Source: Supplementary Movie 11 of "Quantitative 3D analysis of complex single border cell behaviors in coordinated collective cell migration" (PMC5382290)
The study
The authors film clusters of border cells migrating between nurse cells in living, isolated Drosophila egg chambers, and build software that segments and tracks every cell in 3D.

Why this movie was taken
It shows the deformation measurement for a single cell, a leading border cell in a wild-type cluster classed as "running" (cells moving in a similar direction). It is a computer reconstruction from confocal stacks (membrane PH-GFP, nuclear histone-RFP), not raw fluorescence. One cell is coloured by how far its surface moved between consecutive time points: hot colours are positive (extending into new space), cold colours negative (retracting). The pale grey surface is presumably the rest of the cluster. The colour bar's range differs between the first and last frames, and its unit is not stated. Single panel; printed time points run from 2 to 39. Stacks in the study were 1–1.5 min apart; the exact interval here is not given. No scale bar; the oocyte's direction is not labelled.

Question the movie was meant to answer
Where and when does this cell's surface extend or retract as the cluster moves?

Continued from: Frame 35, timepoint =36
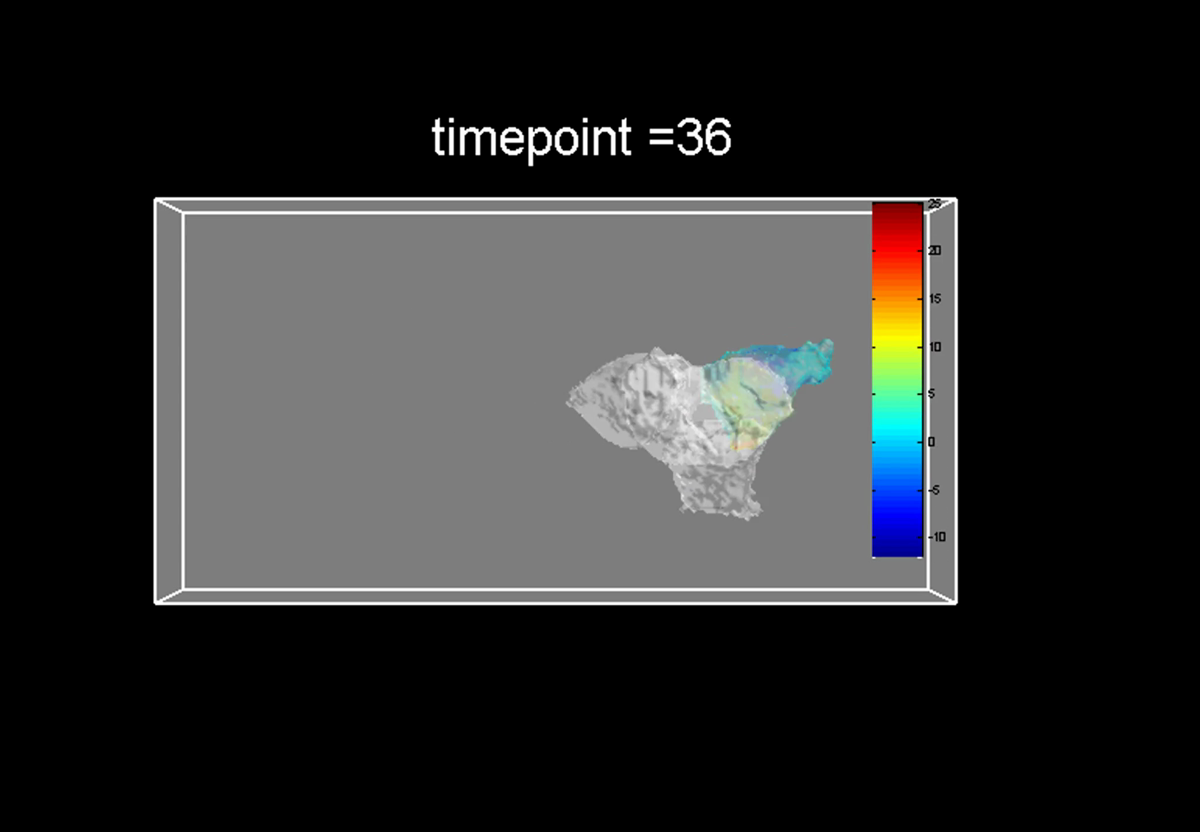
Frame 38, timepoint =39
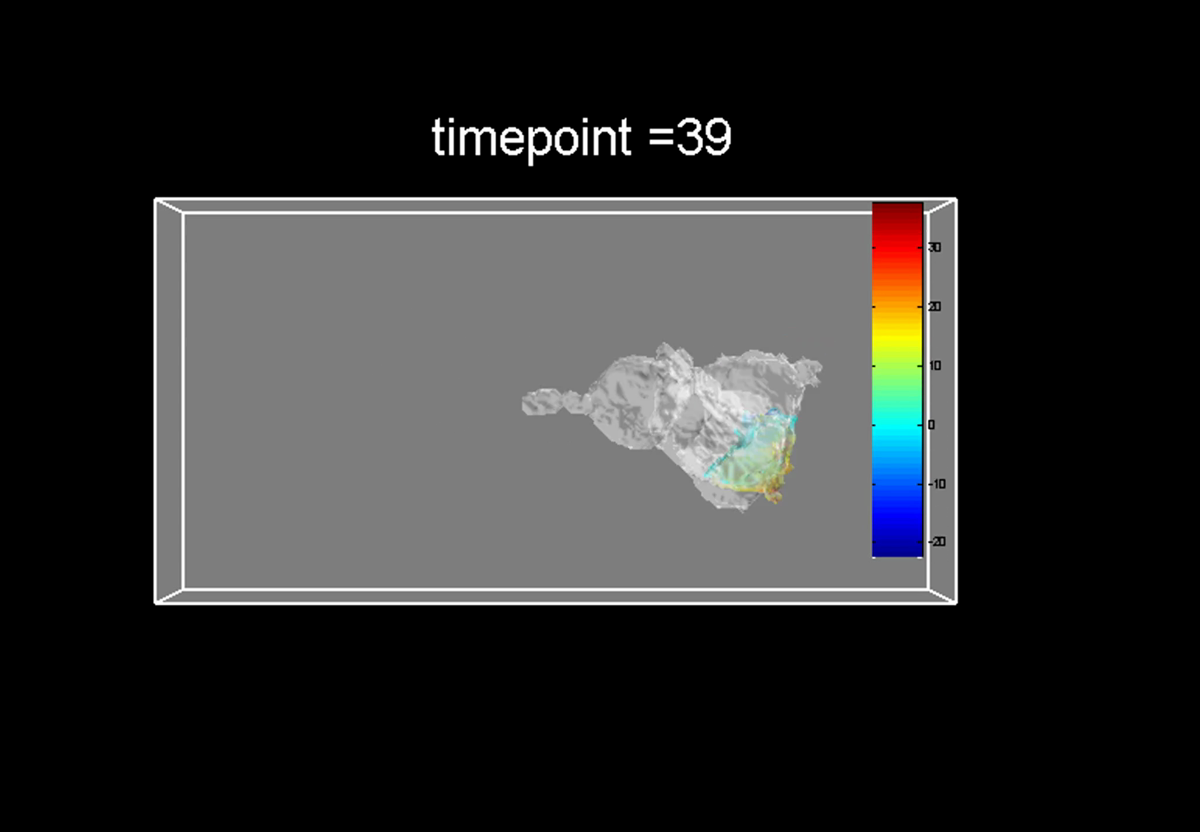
The leader gives up the front, so the run ends in rearrangement rather than advance. A lower lobe extends strongly at 37, then broadens into a wedge along the lower follower, while the upper rear retracts and the forward protrusion shortens slightly. At the last step only the wedge is the leader. The rounded body still at the front is another cell: the study's cell-coloured movie of this cluster shows a follower with its own nucleus lying over the leader's body, and this follower pushes out a short forward probe at 37. The leader's nucleus lies in the wedge by 38. This fits a change of leader, since border cells are known to alternate positions later in migration [PMC8129793]; Rac activity may be falling at the old tip.

Caution remains. The nucleus drops about one and a half of its diameters within two time points, several times its earlier pace. The thin tip changes owner in one step without moving, and the wedge's visible upper edge is only near zero to mildly negative, although a cell withdrawing that far should retract strongly. A tracking swap or misassigned tip is possible.

The lower follower's side protrusion tapers to a point, then shortens, so it was another transient probe. The rearmost cell abruptly shows a long, beaded tail, either a stretched adhesion or segmentation error, while its body edges forward.

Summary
Border cells migrate together between nurse cells. Other work shows that guidance receptors bias Rac-driven protrusion toward the leader, E-cadherin provides grip and cohesion [PMC7200163], and myosin II acts in retraction, at the cluster's rear and at protrusion bases [PMC6718686]. Here the leader extended mainly at its front while its contact face mostly retracted, and followers stayed against it.

After remodelling at time point 2, the leader pushed out a second prong and filled the fork (about 3–6), then forked again by 11. The two prongs alternated until about 16, when a slim protrusion arose between them and became the main front by 21. The leader then dropped a lower corner and surged from its upper side by 26. It rebuilt its front into one upper protrusion by 31.

Front progress was uneven: about a fifth of a cluster length in 2–6 and again in 6–11, much less in 11–16, nearly as much again in 16–21, then less in 21–31. Over 2–31 front and rear travelled about equally far, and the cluster had shortened by 31. From 34 to 37 the tip probably lay at the edge of the imaged volume, so its stall there is uncertain. The leader then extended on its underside and moved down off the front (36–39) as a follower took its place, though a tracking error is not excluded. Nurse cells, Rac and myosin were not imaged, so their roles here are inferred.

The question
The movie answers this partly: clearly for the general pattern, less so for amounts and the ending. Extension concentrates in shifting patches at the front and flanks. Read on each frame's own scale, it is strongest at 3, 12–13, 20 and 27–28, when prongs, corners or shoulders grow, and on the underside at 37–39. Retraction dominates the contact face, clearly at 10, 15, 20 and 34, and also removes losing prongs and corners (16, 21–26). Much of the body scores near zero.

Brief extension at the contact face (2 and later) may reflect segmentation of a shared boundary. The colour range changes and its unit is not stated, so amounts stay relative. Time point 39 needs care: the study's cell-coloured movie of this cluster shows that the body left at the front is another cell, with its own nucleus, and that the leader's nucleus is in the wedge. The small forward tip, which changes owner in one step without moving, is the doubtful part.

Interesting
First, the front repeatedly forks, then fills the gap or drops a prong. The leader may be testing paths between nurse cells. I am confident of the repetition, but not of the cause. Imaging nurse-cell membranes with an actin or Rac reporter would show whether prongs follow nurse-cell junctions.

Second, front and rear often advance out of step: the rear moved farther in 11–16 and 26–31, the front in 6–11 and 16–21. That shows loose coupling. A regular inchworm cycle is not shown, since step-to-step front and rear movements were uncorrelated, without a clear lag, although 32 steps are few. The same comparison in many clusters, with myosin II imaged or reduced, would test it.

Third, the leader seems to be replaced. A lower follower protruded from 32 on, the follower overlying the leader sent out a short forward probe at 37, and it held the front at 39. Border cells are known to alternate positions later in migration [PMC8129793], so weakening leader dominance could explain this. My confidence is moderate, because the leader's nucleus drops unusually fast. The rearmost cell's tail could be a detaching adhesion, with low confidence. Checking the raw membrane and nuclear stacks comes first, then photoinhibiting Rac in the leader and imaging E-cadherin in the tail.

